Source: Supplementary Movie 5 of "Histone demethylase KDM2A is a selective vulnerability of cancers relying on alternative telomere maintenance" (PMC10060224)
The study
The authors use CRISPR/Cas9 to disrupt the histone demethylase gene KDM2A in cultured human cells that maintain telomeres either by the recombination-based ALT pathway or by telomerase (TERT), and compare the effects on growth and division.

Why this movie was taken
It is the control for the telomerase-positive line. The cells are IMR90-T, human lung fibroblasts transformed with large T and immortalized with TERT, carrying a non-targeting guide RNA (sgCtrl). They express GFP-H2B (green, histone, marks chromatin); the grey background appears to be transmitted light. Cells were held in G2 with thymidine then the CDK1 inhibitor Ro-3306, and washed free of it before imaging. Single panel. A yellow dashed square marks the mitotic event(s). Methods state 5 min intervals for 8 h; the red printed clock starts at 0 and is hard to read at the end (perhaps about 3 h). Scale bar 100 µm.

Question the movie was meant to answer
What happens to the chromatin and the cells, particularly in the marked square, after release from the G2 block?

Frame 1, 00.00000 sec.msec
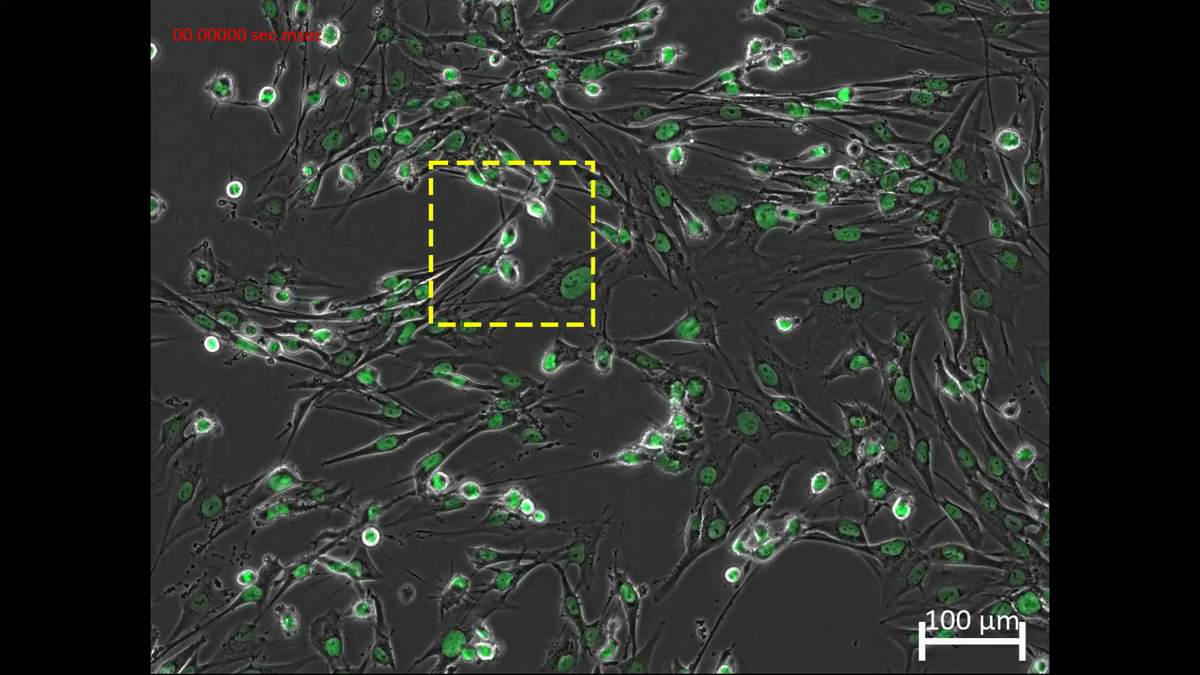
These are human lung fibroblasts whose telomeres are maintained by telomerase, so they do not rely on the recombination-based ALT pathway. Large T disables p53 and RB, which keeps them cycling. The non-targeting guide leaves KDM2A intact, so they set the baseline for how this line divides. GFP-H2B sits in nucleosomes and reports how chromatin is packed and partitioned. Ro-3306 stops CDK1 from driving mitotic entry. In other human cells, washing it out lets CDK1–cyclin B condense chromosomes, dismantle the nuclear envelope and round the cell within tens of minutes, before the sister chromatids separate. The movie asks whether these cells complete that sequence.

At the start most cells are still in interphase: they are spread and spindle-shaped, with smooth oval nuclei in which nucleoli exclude H2B, as expected for a G2 population, though H2B alone cannot tell G2 from G1. A few have already left the block. Above and to the left of the square, one rounded cell holds its H2B as a bar, probably a metaphase plate, and beside it a still-spread cell has dense, irregular H2B, as in prophase or prometaphase. Other rounded, phase-bright cells have compact, intense H2B, including several in the marked square, where I see no clear plate; they may be entering mitosis, but poorly attached or dying cells look similar. The broad, flat cell in the square has an unusually large nucleus, possibly polyploid, which p53 loss would tolerate.

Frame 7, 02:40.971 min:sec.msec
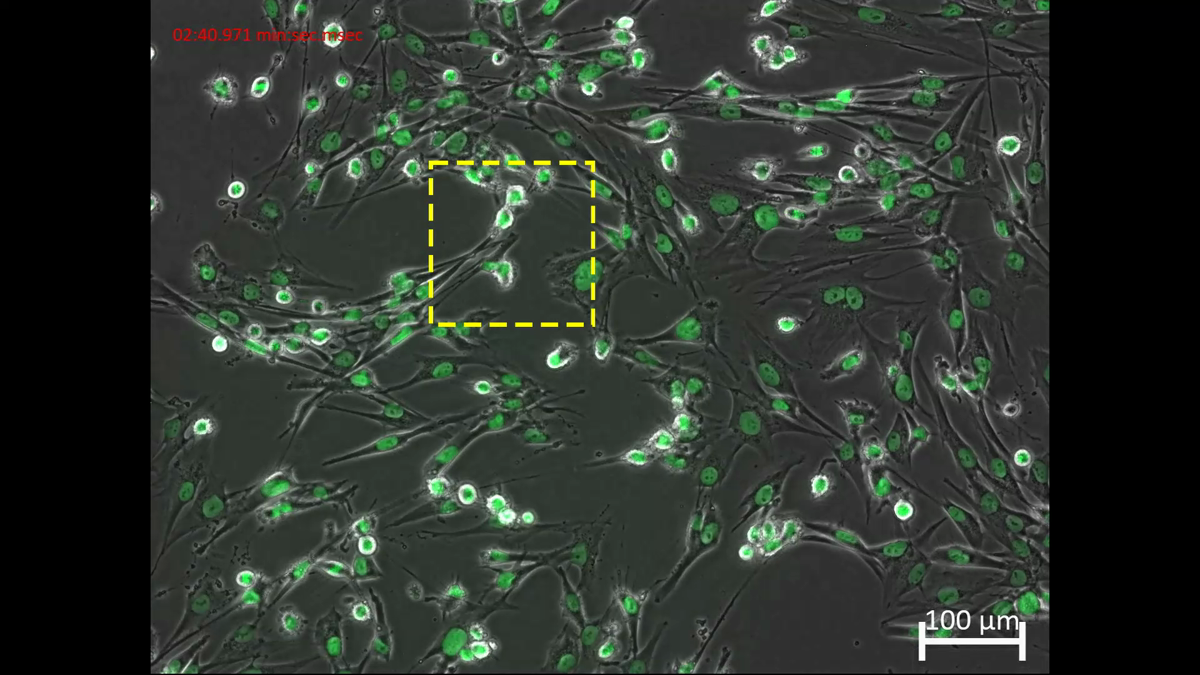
Cells are pulling in their edges, and in at least one this is real mitotic entry, although none in the marked square has yet separated its chromatids. Above and to the right of the square, a spread cell with a smooth oval nucleus draws in its margins and becomes half-rounded within this single step while its H2B brightens, as expected when CDK1 is freed and cortical tension rises. The large flat cell in the square has also withdrawn its broad margin and long process, but its nucleus stays smooth and interphase-like, so that retraction is not mitotic rounding. Actomyosin contraction with weakened adhesion, perhaps after the washout and medium change, is more likely. The rounded cells in the square have drawn closer together and stay compact, without a clear metaphase plate.

Just below the square, a spread cell appears to have become small, phase-bright and H2B-intense, which fits mitotic entry but could equally be detachment. Above and to the left, the round cell that began with an H2B bar still holds it, so its chromosomes remain aligned, while its neighbour with condensed H2B pulls in its processes. Most nuclei remain oval with visible nucleoli, so entry is asynchronous. The raised green haze between cells is background, not extra H2B.

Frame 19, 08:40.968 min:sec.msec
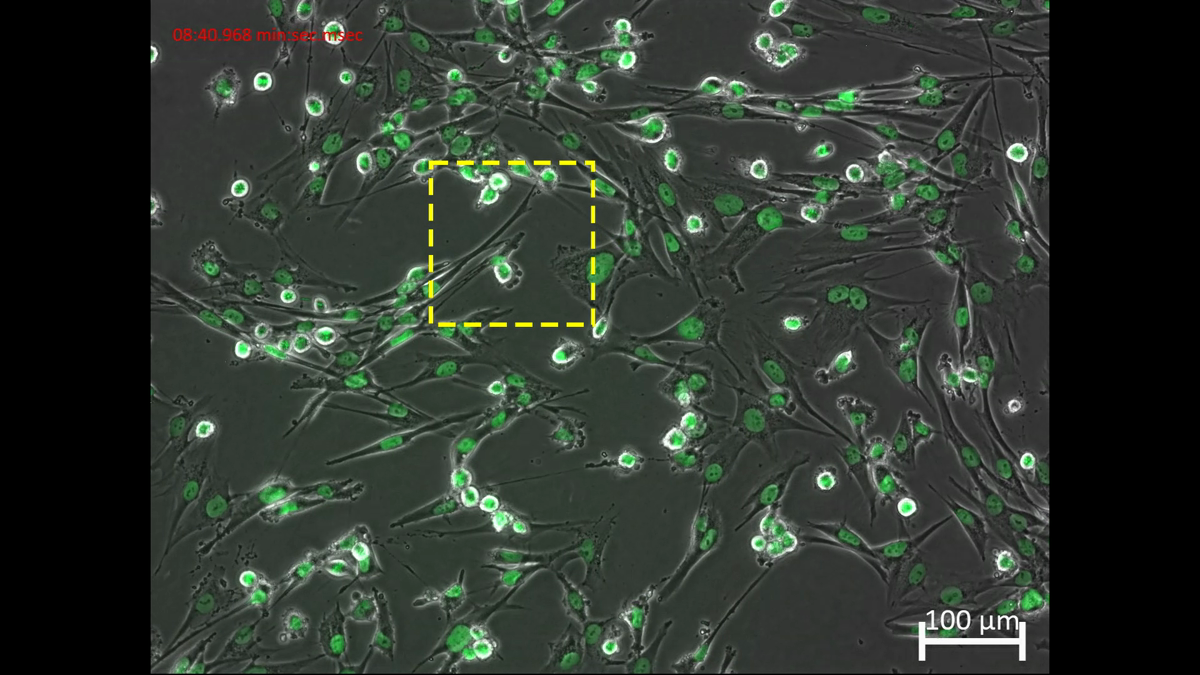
Contraction is still the dominant activity in the square, while a few cells outside it round up for mitosis; no cell in the square has separated its chromatids. The two upper rounded cells moved roughly 20 µm towards their neighbours within one roughly three-minute clock step. That is much faster than fibroblasts usually crawl, so they were probably pulled by a recoiling process or a lost attachment.

The lower rounded cell lost its angular outline and then put out blebs on one side, while its H2B stayed compact without a clear plate. Blebs form where cortical pressure lifts membrane off actin, which happens in mitotic rounding, detachment, early apoptosis and after cleavage alike. Below the square, one spindle cell has contracted to a ragged, vesicle-edged body around a still distinct nucleus, which suggests detachment or damage more than mitotic entry.

Above and to the left, the cell with dense, irregular H2B has rounded up completely beside a neighbour that keeps its H2B bar, so both are very probably mitotic. The half-rounded cell above and to the right holds broad, bright H2B without a plate, consistent with early mitosis. The large flat cell keeps its smooth, oversized interphase nucleus, and most neighbours remain spread, so entry is scattered and not yet a synchronous wave.

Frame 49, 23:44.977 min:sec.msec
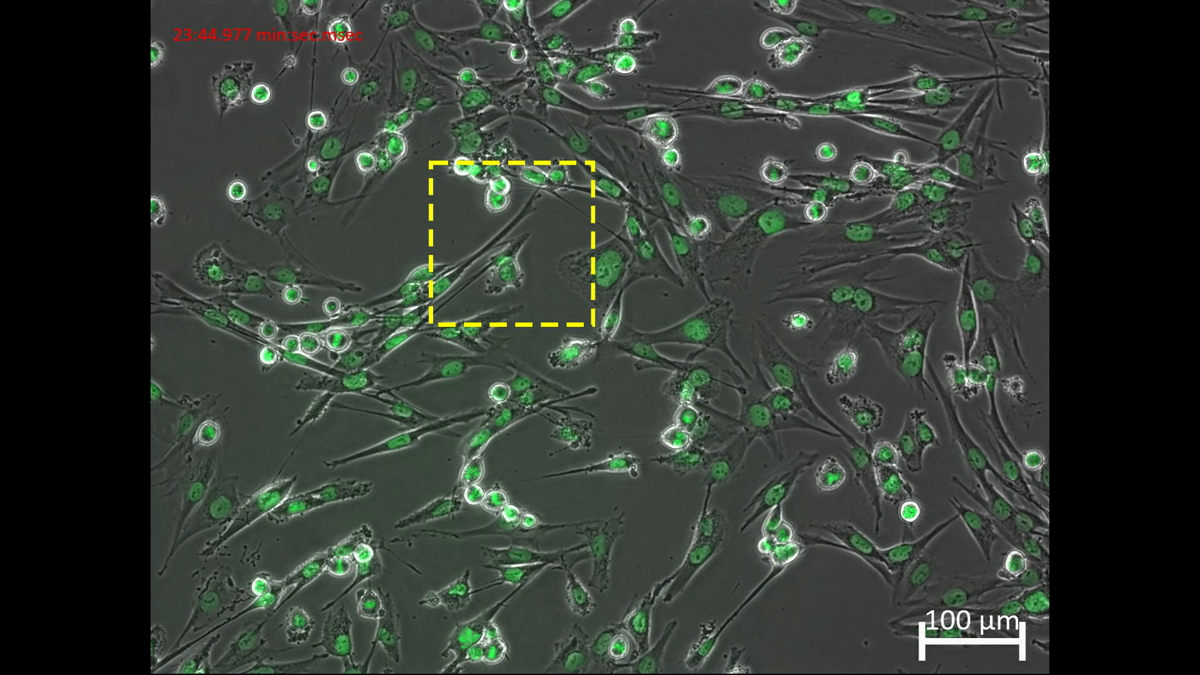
Two behaviours now separate: some compact cells re-spread, while others move through early mitosis. In the marked square, the lower blebbing cell flattens steadily, loses its phase-bright rim and extends a ruffled margin while its H2B dims and spreads into a broader, nucleus-like area. The compact cell just below the square also flattens, and another further down draws out into a spindle. A focus change could thin the halos but not produce these new edges. Actin-driven protrusion and new substrate contacts probably drive this, as after plating, so the rounding of these cells was probably weak adhesion. A second H2B mass beside the lower cell leaves open that it was instead finishing a division begun before imaging. My earlier reading of the cell below the square as possibly entering mitosis now looks wrong.

Above and to the left, the newly rounded cell gathers its H2B into a bar by about 12 minutes. Above and to the right, the large cell finishes rounding and its H2B shrinks to an irregular mass about a third smaller in area, as expected of prometaphase. Left of the square, one round cell holds H2B in a central bar, implying active CDK1 and aligned chromosomes. Of the two upper rounded cells in the square, the lower becomes spherical with irregular, jagged H2B, probably also prometaphase. No chromatids have clearly separated, and the oversized nucleus remains interphase-like.

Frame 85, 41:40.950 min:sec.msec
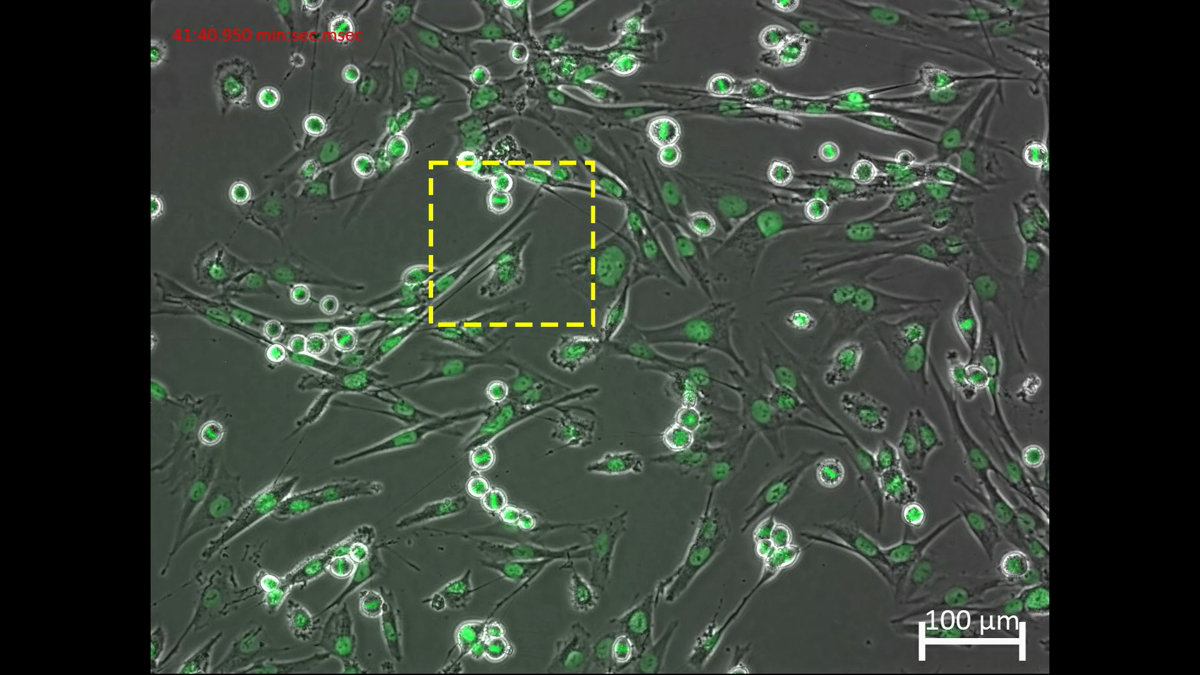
A mitotic wave is now becoming visible, with several rounded cells gathering their chromosomes at the spindle equator. In the marked square, the lower of the two stacked round cells resolves its jagged H2B into a bar across the middle by about 36 minutes, very probably a metaphase plate. Above and to the right, the large cell that rounded soon after washout does the same by about 30–33 minutes, so it has gone from spread interphase to metaphase in roughly half an hour. In the chain of cells below the square, one elongated cell rounds into a sphere and its broad H2B mass begins to narrow over roughly 10 minutes. Cortical tension probably drives the rounding, while kinetochore–microtubule attachments and motors align the chromosomes. Spindle rotation could also reveal a plate previously seen face-on.

Plates already present left of the square and in the chain persist for about 18 minutes without splitting, and I see no anaphase yet. Their cells may still be satisfying the spindle checkpoint.

The lower cell in the square stays flattened with nucleus-like H2B.

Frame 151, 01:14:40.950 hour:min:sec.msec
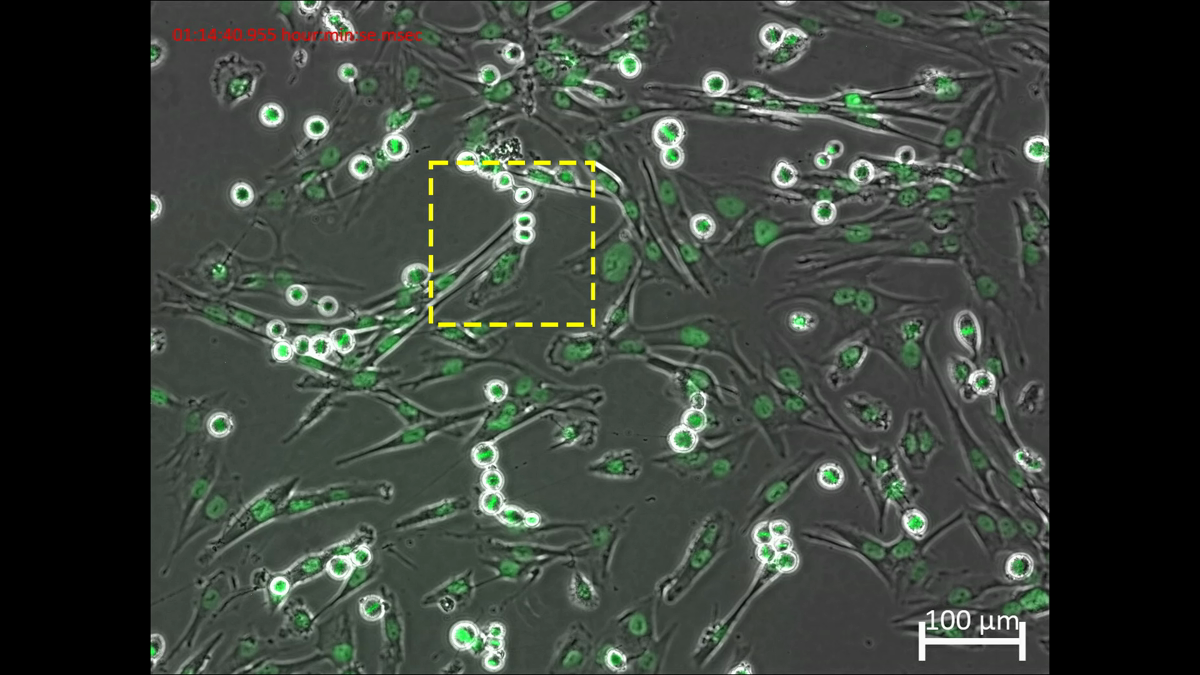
Both stacked round cells in the marked square have now gone through anaphase and cytokinesis. The lower cell holds its plate for about 24 minutes, moving away from its neighbour. One step later the H2B looks rounder, probably as the spindle tilts. At about 1 h 12 min two parallel H2B bars lie at opposite ends of an elongated, furrowing cell, the clearest anaphase so far, and three minutes later it is two touching spheres, each with its own H2B mass. The upper cell, which showed a compact H2B disc but never a convincing edge-on plate, elongates and furrows in the same few minutes. Its daughters pull apart, joined only by a thin strand, so its compact H2B was mitotic after all.

Once kinetochores attach, APC/C–Cdc20 normally triggers securin and cyclin B destruction; separase then cuts cohesin, and a RhoA-driven actomyosin ring cleaves the cell. No chromatin bridge or lagging mass is visible at this resolution.

These are not the first divisions: a round cell near the right edge splits at about 54 minutes, and another in the upper right separates its H2B shortly before the pair in the square. The plate at the square's left edge remains unsplit, so mitotic exit is asynchronous. The spread cell in the square stays interphase-like.

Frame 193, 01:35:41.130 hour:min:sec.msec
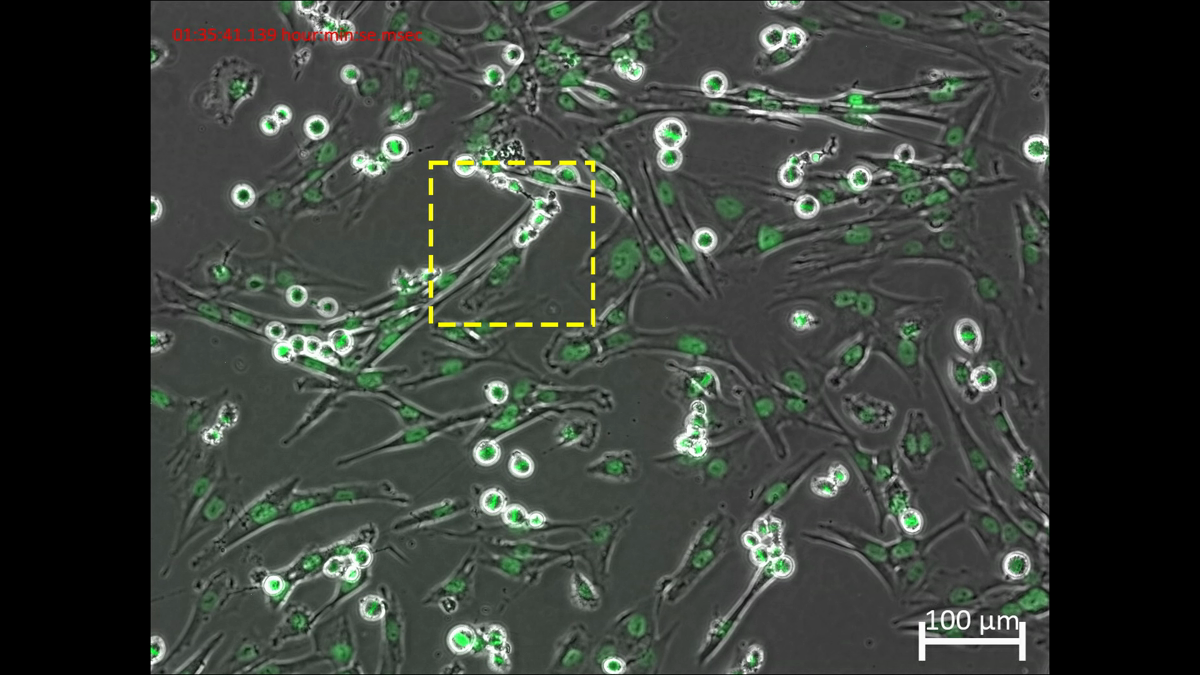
The mitotic wave has moved into exit: the daughters in the marked square are re-adhering while more neighbours divide. For several minutes the daughters stay round. Over the next few they turn irregular and blebbed, and then they lengthen along one another and the adjacent processes. As CDK1 activity falls, phosphatases normally reverse mitotic phosphorylation, so cortical tension relaxes and integrin adhesions and actin protrusions return. Blebbing could also mean apoptosis, but the daughters show small H2B masses without obvious fragmentation, which favours mitotic exit. Their chromatin is still too compact to show clear nuclear reformation, and abscission cannot be judged.

Single round cells have become pairs left of the square, above it, in the cluster right of centre, and later in the lower right. The rounded cell at the square's left edge has probably divided too. Other round cells, including some in the chain below, remain unsplit, so exit is still asynchronous. The oversized nucleus stays in interphase.

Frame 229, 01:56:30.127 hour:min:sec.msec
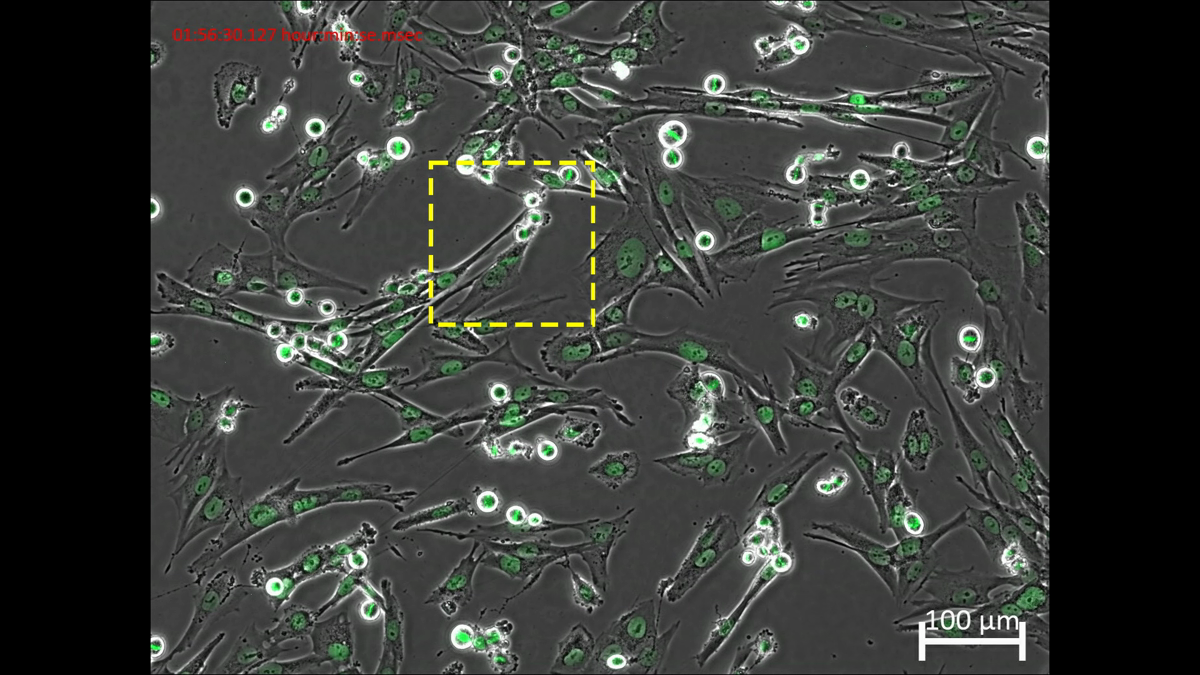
Mitotic exit continues one cell at a time, and the daughters in the marked square are slower to re-adhere than I implied. They stay phase-bright, compact and crowded along the neighbouring processes, and the uppermost has drawn back into a small sphere. Lengthening and blebbing have therefore not yet become stable spreading. Adhesions probably recover more slowly than the furrow closes, although one failing daughter cannot be excluded.

Below the square, a rounded cell splits in two about midway through the interval, and its daughters then become irregular and blebbed, repeating the sequence seen in the square. In the upper right, another round cell becomes a dumbbell with separated H2B masses in the last few minutes, consistent with late anaphase or telophase as the actomyosin ring constricts. Several single round cells still hold H2B bars, probably awaiting anaphase.

Nucleoli and thin cell margins sharpen abruptly because focus improved, so this is not nuclear re-formation or spreading. The oversized nucleus remains in interphase.

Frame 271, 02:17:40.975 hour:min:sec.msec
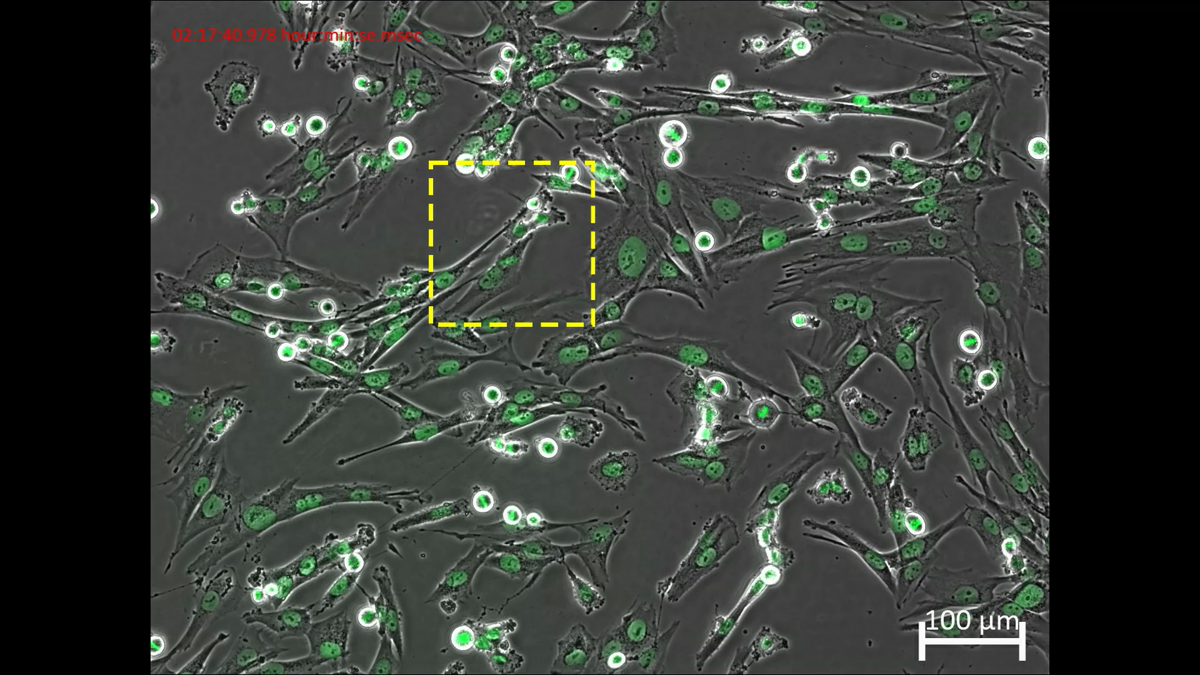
Mitotic exit is now leading to re-spreading. In the marked square, at least one daughter loses its bright rim and pushes a dark, ruffled margin onto the substrate, while another stays small and round. Recovery is therefore uneven, but wholesale failure of these daughters now looks less likely. Elsewhere, several bright pairs flatten into broader bodies with two softer, larger H2B masses, probably as chromatin decondenses and integrin–actin adhesions return.

Left of the square, a round cell cleaves within a few minutes around the first third of the interval, and its daughters then become irregular. The upper-right dumbbell has become a ragged pair, so its division has progressed past the furrowing stage.

Right of centre, a spread cell first compacts its H2B, then pulls in its margins and rounds over several minutes. This looks like fresh mitotic entry two hours after washout, perhaps from a cell not fully at the G2 block. Some round cells still hold unsplit H2B bars, possibly kept in metaphase by the spindle checkpoint. The oversized nucleus stays in interphase.

